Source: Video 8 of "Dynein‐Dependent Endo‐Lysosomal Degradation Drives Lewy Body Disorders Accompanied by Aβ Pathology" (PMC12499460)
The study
The authors grow primary hippocampal neurons from embryonic C57BL/6 mice with adult hippocampal slices, or medium from such slices, taken from 9-month-old wild-type or 5xFAD (Alzheimer's model) mice. They test how this environment affects the handling of α-synuclein preformed fibrils (PFFs) and organelles.

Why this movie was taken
It is the wild-type-medium condition of a live-imaging set in microfluidic chambers, where neurites grow along narrow grooves. Neurons received wild-type slice medium mixed 1:1 with fresh medium. Green is taken to be lysotracker, a dye marking acidic organelles such as lysosomes. In this chamber assay, pHrodo-red-labelled PFFs were added to the axonal compartment; no red channel is visible here, and whether these neurons received PFFs is not stated for this movie. A single panel shows one horizontal strip, apparently a groove; which end faces the cell bodies is not stated. 30 frames; frame interval and scale are not given.

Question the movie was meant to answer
Do lysotracker-labelled organelles move along the axons in wild-type slice medium, and if so how, and what do they look like?

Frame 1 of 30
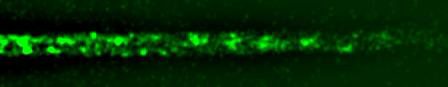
The groove probably holds a small bundle of hippocampal neurites whose acidic organelles are loaded with lysotracker, a weak base that becomes protonated and trapped wherever the V-ATPase keeps a lumen acidic. The labelled pool would include lysosomes, late endosomes and autophagosomes that have fused with them. In axons studied elsewhere, microtubules point plus-end outward: dynein carries maturing degradative organelles toward the soma, while kinesins carry others outward, and many pause or sit still. This traffic is how an axon would send endocytosed cargo such as α-synuclein fibrils for degradation. These neurites did receive fibrils: the companion two-channel recording (Video 9) shows this same groove with pHrodo-labelled PFFs in it. The movie asks how the acidic pool behaves in wild-type slice medium, as the reference for 5xFAD medium.

At the start, the neurites hold many acidic organelles, so acidification is working along much of the groove. Compact puncta lie side by side across the bundle's width, suggesting several neurites, and some merge into larger patches that may be clustered organelles or unresolved neighbours. They are crowded at one end, separate into spaced clusters further along, and fade to faint specks at the other. The crowded end probably faces the cell bodies, where mature lysosomes are enriched in other work (PMC8932522): in the companion recording, fibril signal relative to lysotracker rises about threefold toward the sparse end, as expected if that end leads to the axonal compartment where fibrils are added. Fewer neurites or a drop out of focus could still account for part of the fading. One frame cannot show which organelles move.

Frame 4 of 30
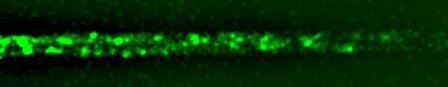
Most of the larger acidic organelles are parked during this interval. The big cluster at the crowded end and the bright puncta along the bundle's edges keep their places over four frames, as do the centres of the spaced clusters further along. They are probably lysosomes or autolysosomes that are paused or tethered, since a motor holding them on a microtubule need not be pulling; without a frame interval, slow drift cannot be excluded.

The finer signal between them is less steady. Faint specks come and go, the spaced clusters loosen and tighten, and two puncta along one edge of the crowded half stand out more by the end. Small vesicles may be shuttling past or jostling within the clusters, but focus and noise could produce the same flicker, and none can be followed along a directed path. So far the neurites show a retained, still-acidic organelle pool, with no clear net transport toward either end.

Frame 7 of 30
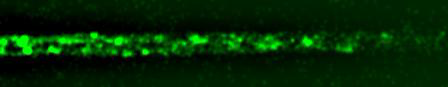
The parked acidic organelles are still holding position, which strengthens the case for a largely stationary pool. The large cluster at the crowded end and the two bright puncta nearest the opposite edge stay in place through frame 7 and remain bright, so these organelles are probably keeping both their anchorage and their acidity.

Smaller organelles along the other edge are less settled. One small punctum fades steadily until it is lost in the surrounding signal, while another in the same stretch creeps toward the sparse end by less than its own width. The fading organelle probably left the focal plane or moved away; lumenal pH rising or dye leaking out would look the same. The creeping one may be briefly tugged by motors, or its neurite may be shifting. Neither makes a sustained run, and the looser clusters change shape back and forth without net displacement. Vesicles that travel fast between frames could still be missed.

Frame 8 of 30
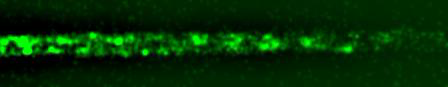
The acidic organelles still behave as two populations: large ones that stay put and small ones whose signal reshuffles around them. The large round punctum in the crowded half holds its place and brightness while its smaller neighbours change within one frame. One inside the bundle is lost, another along the opposite edge dims, and a faint one on the sparse-end side becomes clearer. Small vesicles probably move in and out of focus or jostle past the anchored lysosomes, but the losses and gain cannot be linked into one organelle's path, and a change this brief is no larger than the earlier flicker.

Toward the sparse end, an elongated edge patch tightens into a compact punctum with a faint trail toward the crowded end. Its organelles may have drawn together, or one may have shifted slightly outward along the neurite; a refocused patch would look similar. There is still no sustained run.

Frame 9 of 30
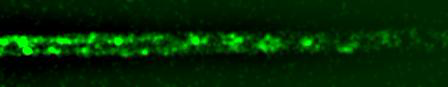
The acidic organelles again stay where they are, and the tightening suggested at frame 8 did not last. The edge punctum toward the sparse end spreads back into a dimmer, elongated patch in the same place, so the earlier hint of outward movement now looks more like flicker, refocusing or local jostling than transport.

The round punctum in the crowded half and the smaller one on the opposite edge keep their positions, as expected of paused or tethered lysosomes. Around them, the fainter signal redistributes without a path that can be followed: one cluster toward the sparse end looks looser, while its neighbour remains a compact spot. These organelles are probably shifting slightly within their neurites, perhaps through brief, opposing motor pulls, but passive jiggling would look the same. No directed run is visible.

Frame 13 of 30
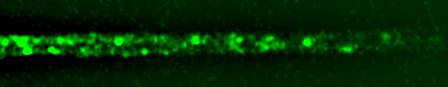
The anchored acidic organelles hold their places for four more frames, so a mostly parked pool remains the best reading of these neurites. The large round punctum in the crowded half barely shifts, and the bright spots toward the sparse end keep their spacing. A small neighbour beside the large punctum sharpens around frame 11, then fades by frame 13. The large one does not visibly grow or move, so this gives no evidence of fusion; the small vesicle probably slipped out of focus or moved off.

Some larger patches now look like neighbouring organelles rather than single bodies. The crowded-end cluster partly resolves into two round bodies at frame 12 before blurring together again, and the pair midway along merges into a wedge at frames 11 and 12, then separates. Lysosomes can touch briefly in other cells, but small shifts or focus changes could explain this equally well. The reshuffling shows no preferred direction and no run.

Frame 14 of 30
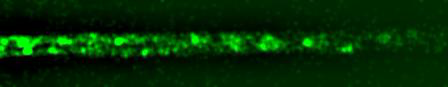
The acidic organelles remain parked, and the change in this one step is local regrouping within the crowded half. A bright punctum and its smaller neighbour, separate at frame 13, now form one elongated body. The smaller organelle may have been drawn against the larger one, as happens when lysosomes dock or briefly touch in other cells, but a single frame cannot distinguish contact from fusion or from blur between close neighbours. A punctum across the bundle holds its place, so the whole bundle has not simply shifted.

The large round punctum also stretches slightly toward the sparse end while staying anchored, and a cluster further along draws into a rounder patch as the one beside it loosens. These opposite changes suggest independent jostling, perhaps by opposing motors, or refocusing, rather than transport in one direction. The signal stays strong, so lumenal acidity is probably maintained, and no organelle makes a traceable run.

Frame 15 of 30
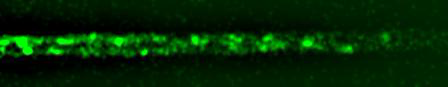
The acidic organelles remain parked, and the cluster that looked like one rounded patch at frame 14 now resolves into several puncta on both sides of the bundle. The cluster beside it also separates into smaller spots. This fits groups of lysosomes lying close together, perhaps in adjacent neurites, better than single large bodies. The whole field darkens slightly in this step, which would open the gaps between neighbours, so the regrouping at frame 14 need not have been independent organelle movement.

In the crowded half, the large round punctum loses its brief stretch without leaving its place. The elongated body persists for a second frame, now slimmer and aligned with the neurite, so its organelles may be in contact or queued along one microtubule track; fusion is still unproven. Nearby, an edge punctum becomes compact and brighter while a small one across the bundle dims, but no path links them. No directed run is visible.

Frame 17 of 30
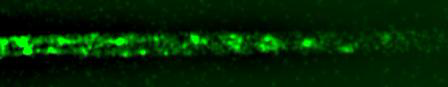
One small acidic organelle at the bundle's edge, between the two large round puncta, begins to slip back toward the crowded end while the larger organelles stay parked. It retreats a little in each frame from 14 to 17, about a third of its own width in all, and stays compact and bright. The step is small, but it repeats in one direction and the large puncta do not share it, so it is probably more than jitter: a slow motor pull, or slippage of a loosely tethered vesicle.

The elongated body in the crowded half now looks more like organelles in contact than a fused one. By frame 16 it has a bright rounded head with a dimmer tail toward the sparse end, and by frame 17 it is wedge-shaped with its head still in place. This fits an anchored lysosome with a smaller vesicle queued or docked beside it, though refocusing could also reveal the difference. Across the bundle, another elongated body loses signal at its sparse end while its other end stays put; a small organelle may be drawing in or dropping out of focus. The large punctum lengthens again without leaving its place. No sustained run appears.

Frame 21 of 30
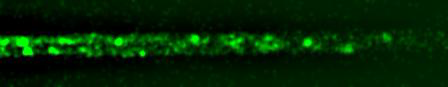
The small acidic organelle at the bundle's edge keeps retreating toward the crowded end until frame 20, then turns at frame 21. Counted from frame 14, it backs up by about half its own width in small steps of one direction, while the large puncta hold their places. In the companion recording of this groove, pHrodo-fibril signal follows the same path, so this organelle probably carries internalised PFFs. If the crowded end faces the cell bodies, the drift is retrograde and dynein could drive it, but it is far slower and shorter than a run, and slippage of a tethered vesicle is also possible.

The rest of the pool remains parked. The wedge-shaped body in the crowded half looks more like neighbouring organelles than a fused one: its head rounds up at frame 18 with a fainter spot just beyond it, the tail is hardly visible at frame 19, and the body is elongated again at frames 20 and 21, while the head stays in place. A completed fusion would not be expected to come apart like this. An edge punctum nearby is compact at frames 18 and 19 and then fades with no path leading away. Toward the sparse end, the spots keep their spacing and a faint one sharpens in place at frame 21. Anchorage and acidity persist.

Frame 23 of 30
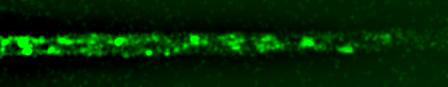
The small acidic organelle that had been slipping back at the bundle's edge now makes a short movement the other way, the fastest shift so far, while its larger neighbours stay anchored. Still compact and bright, it advances toward the sparse end over two steps, covering nearly its own width, the first step longer than the second. Because the nearby large puncta hold their positions, the whole bundle has not drifted. In the companion recording of this groove, the fibril signal makes the same move, so the organelle probably carries PFFs with it. A slow retreat followed by a quick advance suggests opposing motors on one vesicle. If the sparse end is distal, as the fibril distribution suggests, the advance is anterograde and kinesin would be the likely motor; release from a stretched tether is also possible.

Ahead of it, a row of small puncta becomes distinct by frame 23, leading toward the next large punctum. These may be vesicles queued along one neurite or newly in focus; no path links them to the moving organelle. Most of the pool remains parked.

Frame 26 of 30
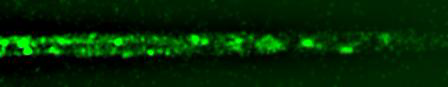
The small acidic organelle that had been advancing along the bundle's edge has stalled. It creeps slightly further toward the sparse end at frame 24, then holds its place through frame 26, still compact and bright. From the turning point of its earlier retreat it has covered about one and a third of its own widths, so this was a brief back-and-forth shift rather than the start of a run, as if a motor pulled for a moment before the vesicle was caught or tethered; local jostling remains possible. The spot just ahead stays put. The middle spot of the row is lost at frame 24 and the farthest dims by frame 26, with no path leading away, so those vesicles give no evidence of a moving queue.

In the crowded half, the wedge-shaped body separates into a rounded head and smaller tail spot at frame 25, then blurs together again, supporting neighbouring organelles rather than a fused one. Further along, a companion beside the large punctum becomes distinct without approaching it, while a nearby cluster fills into one hazy patch by frame 26, probably from small shifts or refocusing. The larger pool remains anchored and acidic.

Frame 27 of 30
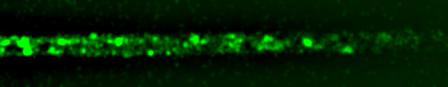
The acidic organelles remain parked, and the hazy patch toward the sparse end opens back into several: a compact spot at one edge and an elongated group across the bundle. That patch was therefore probably neighbouring lysosomes blurring together rather than one swollen body, and its brief filling was not an accumulation. In the crowded half, the body across the bundle from the wedge-shaped one shows a rounded head with a smaller spot beside it, and its head stays in place, so it too looks like separate organelles in contact; the wedge-shaped body itself stays elongated, with no separate tail spot.

Between the wedge-shaped body and the crowded-end cluster, two small puncta on the same edge fade within this one step. They may have left the focal plane or moved off, but no path leads away, and neither the cluster nor the wedge visibly gains a vesicle. The small organelle that advanced earlier is still stalled in place, which supports a brief shift rather than a run.

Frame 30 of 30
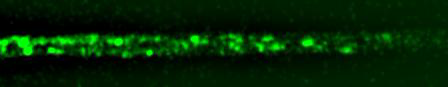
The acidic organelles end the movie much as they began it, mostly parked and with no overall loss of lysotracker signal, so these neurites probably keep both anchorage and V-ATPase-driven acidity. The small organelle that advanced earlier dims at frame 28 and brightens again, but stays stalled, edging back by only a fraction of its width. The spot just ahead of it disappears at frame 28 with no visible path.

Near the crowded end, the wedge-shaped body rounds up at frame 28, shows a tail spot again at frame 29, and spreads into dimmer patches by frame 30, with its head still in place. The body across the bundle blurs into one slanted shape at frame 28, then shows its own head and tail. Both behave as expected of neighbouring organelles jostling or refocusing rather than of fused ones.

Across the 30 frames, this groove shows compact or clustered organelles, local shifts, and one small organelle that slowly retreats and then briefly advances, but no sustained run. Without a frame interval, faster or rarer transport could be missed.

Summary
Axons depend on acidic degradative organelles, which in other work are carried by dynein and kinesin along microtubules, with many pausing. In this groove, lysotracker marks an acidic pool that is mostly parked. At frame 1 the neurites hold many organelles, crowded at one end and gathered into spaced clusters toward the other. The large puncta and cluster centres largely keep their places, and overall lysotracker signal does not fall through frame 30, so anchorage and V-ATPase-driven acidity probably persist. Smaller organelles brighten, fade and regroup around them, mostly without traceable paths. One cluster looks like a rounded patch at frame 14 but resolves into several puncta by frame 15. A wedge-shaped body in the crowded half repeatedly resolves into a head and tail (frames 16–29), and a second body across the bundle does the same (frames 27–30), which suggests neighbours rather than fused organelles. One small edge punctum retreats toward the crowded end by about half its width (frames 14–20), turns, advances toward the sparse end by a little over its width (frames 21–24), then stalls to the end.

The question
The movie answers this partly. Lysotracker-labelled organelles are present and move locally, but most stay parked: the large puncta hold their positions in frames 1, 8, 15, 23 and 30. The clearest movement is one slow retreat and quicker advance by a single small organelle (frames 14–24), and no organelle makes a sustained run. They look like compact, bright puncta and irregular clusters, some of which are unresolved neighbours; true size and shape cannot be judged without a scale. Companion Videos 7 and 9 show this same groove with pHrodo-labelled PFFs. Relative to lysotracker, fibril signal rises toward the sparse end, so that end is probably the distal, axonal side, and the advance was probably anterograde. Speed is unknown and fast runs could fall between frames. In the 5xFAD-medium counterpart (Video 11), a different and noisier groove, the larger puncta also stay in place, so parking is not peculiar to wild-type medium; one groove each cannot show how the media differ.

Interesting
First, the clusters in the sparser half sit at roughly even intervals, about five small-punctum widths apart, and persist throughout. Several are also strong in fibril signal in the companion recording. They could mark varicosities or presynaptic sites where fibril-loaded organelles are held. Their persistence is clear, but five intervals in one groove cannot establish regularity or its cause. Co-labelling synapsin and mitochondria, then measuring spacing across many grooves, would test this.

Second, the small edge punctum retreats, advances and stalls while larger neighbours stay put (frames 14–30), and the fibril signal follows the same path in the companion recording. It is probably one PFF-carrying acidic vesicle pulled by opposing motors, with larger lysosomes tethered. Confidence is good that it moves, low on the cause, from one event. Faster imaging with LAMP1 and Rab7 markers, plus kinesin or dynein inhibition, could relate size and identity to motility.

Third, the wedge-shaped body repeatedly separates into head and tail without visibly completing fusion (frames 16–29). This could be prolonged docking, or just two organelles in neighbouring neurites. Confidence is moderate that they are separate, low that they touch. Super-resolution imaging of sparsely labelled axons, with a lumenal content-mixing assay, would distinguish these.

